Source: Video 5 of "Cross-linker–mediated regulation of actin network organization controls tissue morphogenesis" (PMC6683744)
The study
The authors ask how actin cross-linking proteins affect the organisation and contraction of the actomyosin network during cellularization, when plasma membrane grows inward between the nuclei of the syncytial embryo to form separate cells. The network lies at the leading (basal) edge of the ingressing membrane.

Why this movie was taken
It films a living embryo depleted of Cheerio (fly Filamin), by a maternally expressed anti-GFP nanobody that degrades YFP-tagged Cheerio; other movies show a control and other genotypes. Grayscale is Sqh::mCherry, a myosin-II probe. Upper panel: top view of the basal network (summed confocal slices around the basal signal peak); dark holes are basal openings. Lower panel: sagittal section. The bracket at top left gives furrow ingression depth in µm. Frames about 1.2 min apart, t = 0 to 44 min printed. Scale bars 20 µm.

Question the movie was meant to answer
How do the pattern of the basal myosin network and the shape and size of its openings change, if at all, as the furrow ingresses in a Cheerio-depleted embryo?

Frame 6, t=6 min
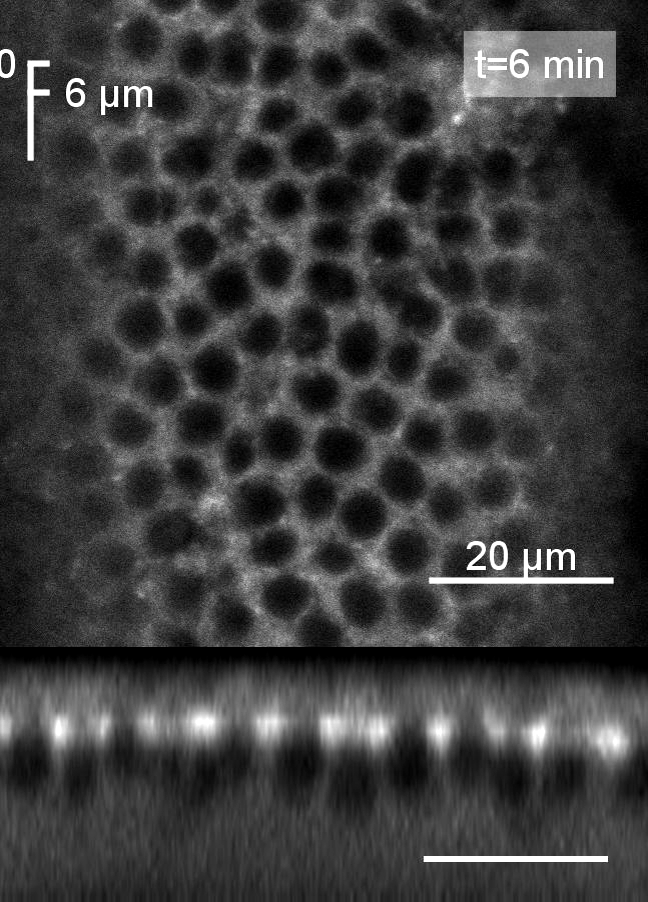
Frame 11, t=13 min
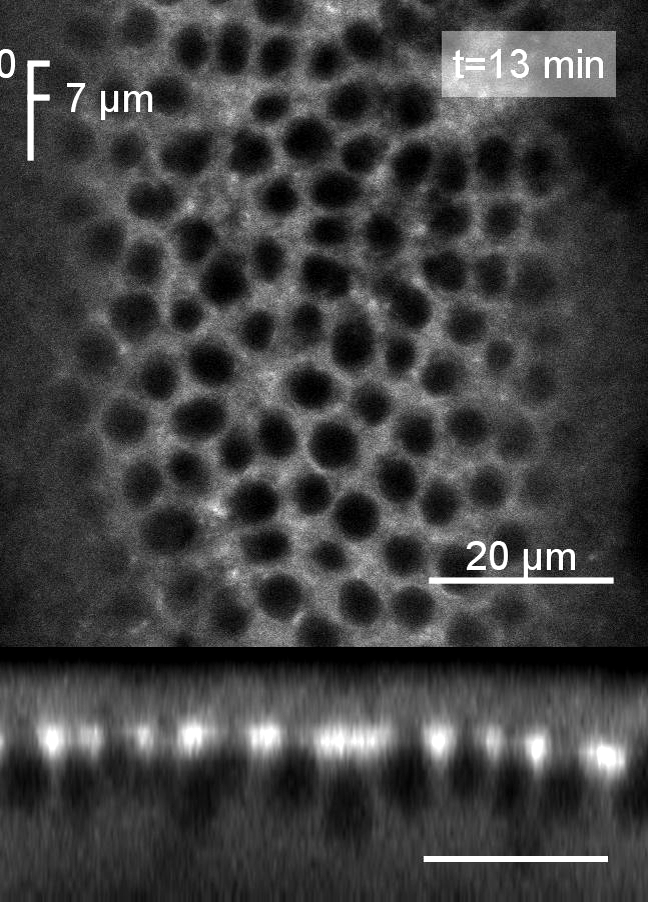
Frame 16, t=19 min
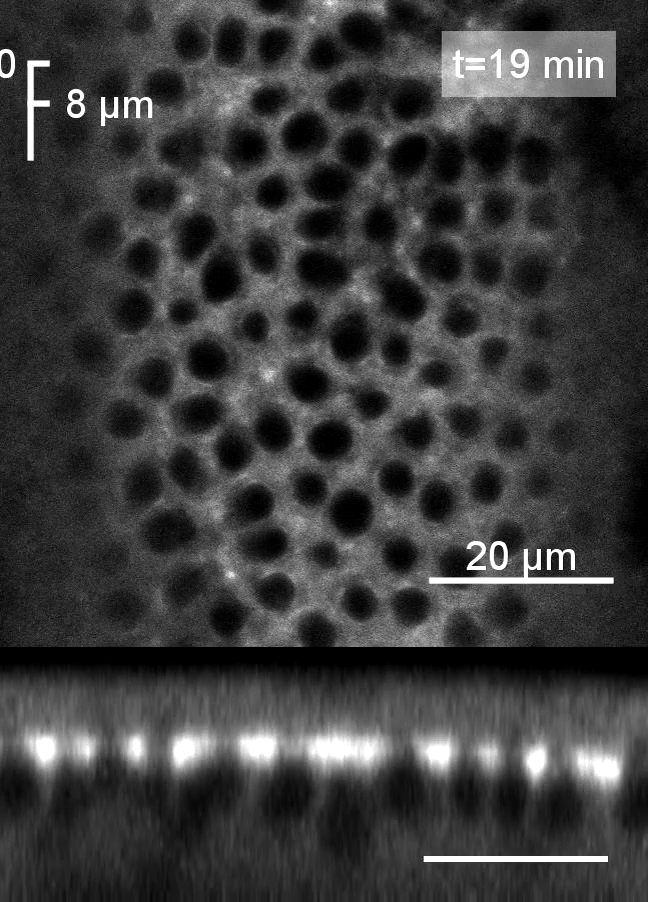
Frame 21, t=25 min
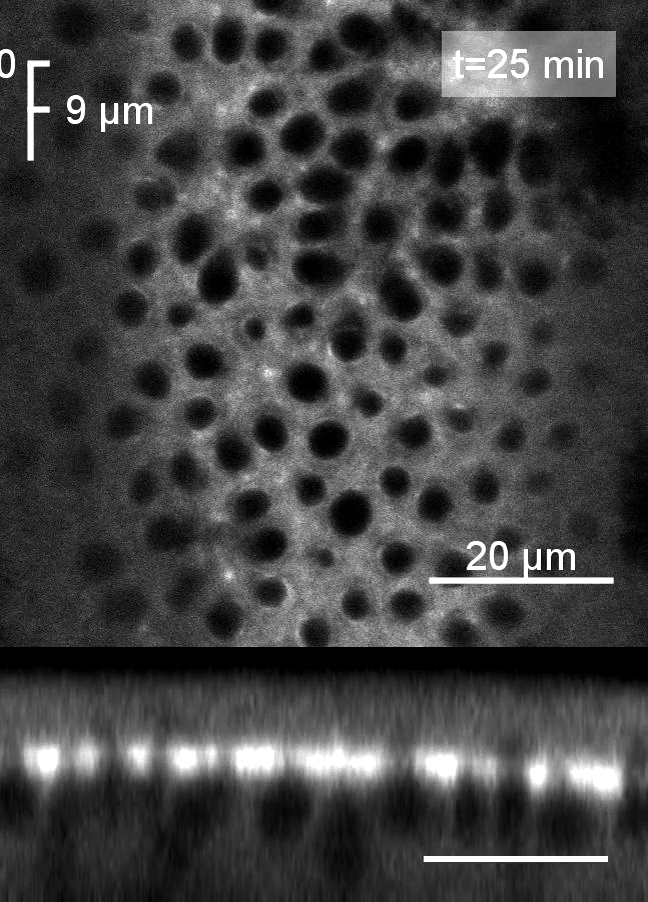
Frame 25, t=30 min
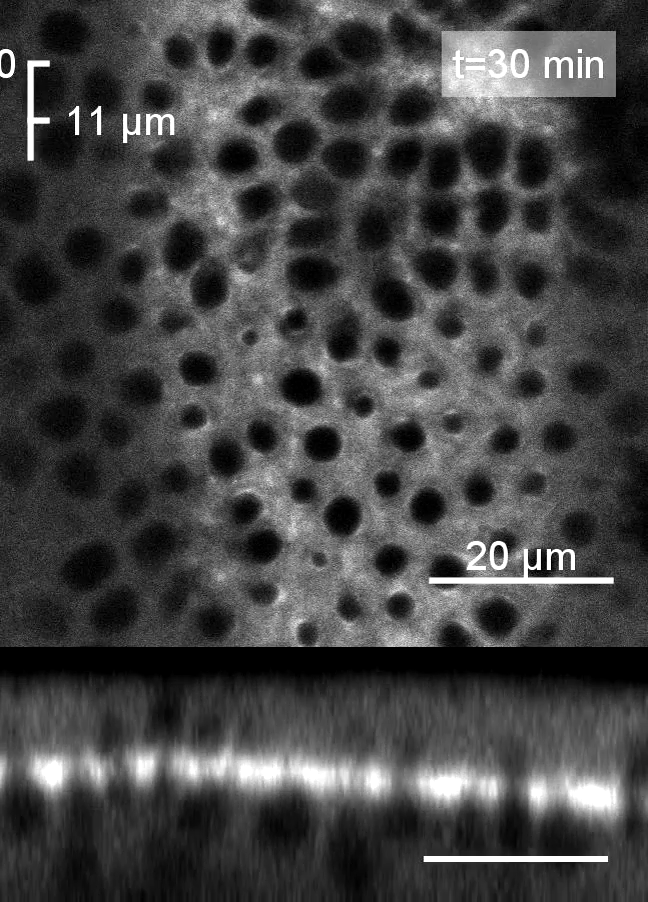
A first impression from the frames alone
Early-sealed cell base over an unusually deep dark body, with dark bodies still below the front late. Seen: an opening left of centre fills with Sqh by 13 min, above a dark body deeper than its neighbours. When other bodies stand above the front (33-42 min), part of the central section looks poor in dark bodies, and some dark bodies remain below the front. Inference: a base that seals before its nucleus passes could exclude that nucleus and leave an anucleate cell. The movie does not link the early deep body to a later one, and a faint body later appears close to the same section position, so the nucleus may have passed or an out-of-plane neighbour may be showing.

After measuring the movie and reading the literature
A dark body sinks beneath an early-closed cell base
In one filamin-depleted fly embryo, a forming cell base that was already partly filled at the first frame closed within about 13 minutes, and a dark, nucleus-like body beneath it sank inward faster than the membrane front; whether the cell ended up without a nucleus was not seen.

Three tests needed for the strong claim are missing: a DNA marker, earlier frames, and sight of the final cell. The movie therefore cannot show an anucleate cell, and none was verified.

What it shows is a link between its two panels. Myosin along the section's front matches a 4.5 um slab running down a column of the top view, r=0.86-0.94 in six of six time windows. On that map the early-closing opening lies over the deep dark body (x~356 against 345-362), and the two stay aligned to 30 min. The opening was already partly filled at the first frame (0.35, open neighbours about 0) and nearly full by 13 min. The body went from 12.1 to 19.5 um below the surface in 25 min while the front moved 5.1 to 8.8 um. Its lower edge is deeper too, which argues against glare. A body later seen above the front at the same section position coexists with it and fits a neighbouring open cell.

Several measurements cut against a simple story. At the first frame the body was barely deeper than several others (lower edge 8.7 against 8.3-8.4 um). By 30 min only 2 of 10 bodies had sunk 10 um or more below the front. Both had filled front above them from the start, but 4 of 6 bodies under filled front did not sink. A second opening that closes later drifts 2.6 um away from the body attributed to it, so it is a weak second case.

I favour a nucleus leaving the cortex with the network closing over it, about 50%; exclusion by premature constriction is about 35%. The order of events is untested.

Early closures were rare and roughly counted: 6 of 58 by tracker, 3 clear by eye, against 0 of 57 in the control, 0 of 62 in bnk and 1 of 60 (a track merge) in Fimbrin KD. One embryo per genotype cannot assign this to Filamin. Dark bodies below the front also occur under open rings in bnk and throughout the double mutant.

The source reports premature constriction in Cheerio KD and trapped nuclei in bnk; Figs 4P and 6C show Cheerio KD nuclei or dark bodies low or uneven. Fig 5 and the supplementary figure images were not opened. The nearest opened paper on nuclear loss is the heat-stress study; Graf mutants squeeze nuclei. What remains new is one registered example. Histone imaging from cycle 13 onward would settle it.

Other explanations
1. Premature closure excludes or pushes down a cortical nucleus (about 35%). For: constriction is premature in this genotype (Fig 4R), and the body becomes an outlier while the opening fills. Against: the opening was already abnormal at f1; 4 of 6 bodies under filled front stayed in place. Candidate opening n3 (Sqh 0.05 at f13 to 0.55 at f29) has a weak link: its map position (x~305 at f25) is 24 px (2.6 um) from the body attributed to it (x 281), and it is at the slab edge.
2. Myosin glare makes the body look deep (about 3%): the lower edge is about 4 um deeper too.
3. Yolk or vesicle (about 7%): early size and darkness resemble nuclei, but there is no DNA marker.
4. Nucleus passes late into a normal cell (about 5%): the later upper body coexists with the deep one and fits n2, but the deep body is not followed to the end.
5. Trailing halves of squeezed nuclei explain many OTHER late bodies below the front, as in bnk V3.

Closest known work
Nearest: PMC13197460 (passages opened): heat causes mitotic failure and DNA damage response; nuclei are 'kicked out' and cortical nuclei lost during cellularization. Same kind of outcome; cause differs and no filamin.
PMC6683744 (source, passages and figures opened): trapped or squeezed nuclei in bnk, front stalled above nuclei in the double mutant; Cheerio KD constricts early.
PMC8081525 (passages opened): Graf loss gives premature rings and bottleneck-shaped nuclei; whole-nucleus exclusion not in the passages read.
PMC6110771 (passages opened): nothing on nuclear loss found. PMC4825652, PMC13225219: abstract openings only.
Left as new: one Cheerio KD example of an early-closed base registered to a sinking body. Nuclear fallout itself is established knowledge.

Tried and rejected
Matching the section to a ROW of the top view gave inconsistent, chance-level fits; an initial narrow column search was ambiguous until offset and slab width were widened. Automated depth peaks include false peaks near the surface and panel bottom; seeded tracks were added, and track 4 jumped to body 3. Closure counts vary (4, 6 or 3 of 58) and are used only as a rough contrast. Dropped: the claim that sealing generally goes with sinking (4 of 6 bodies under filled front did not sink), the claim that the body was already clearly displaced at f1, and n3 as a firm second case.

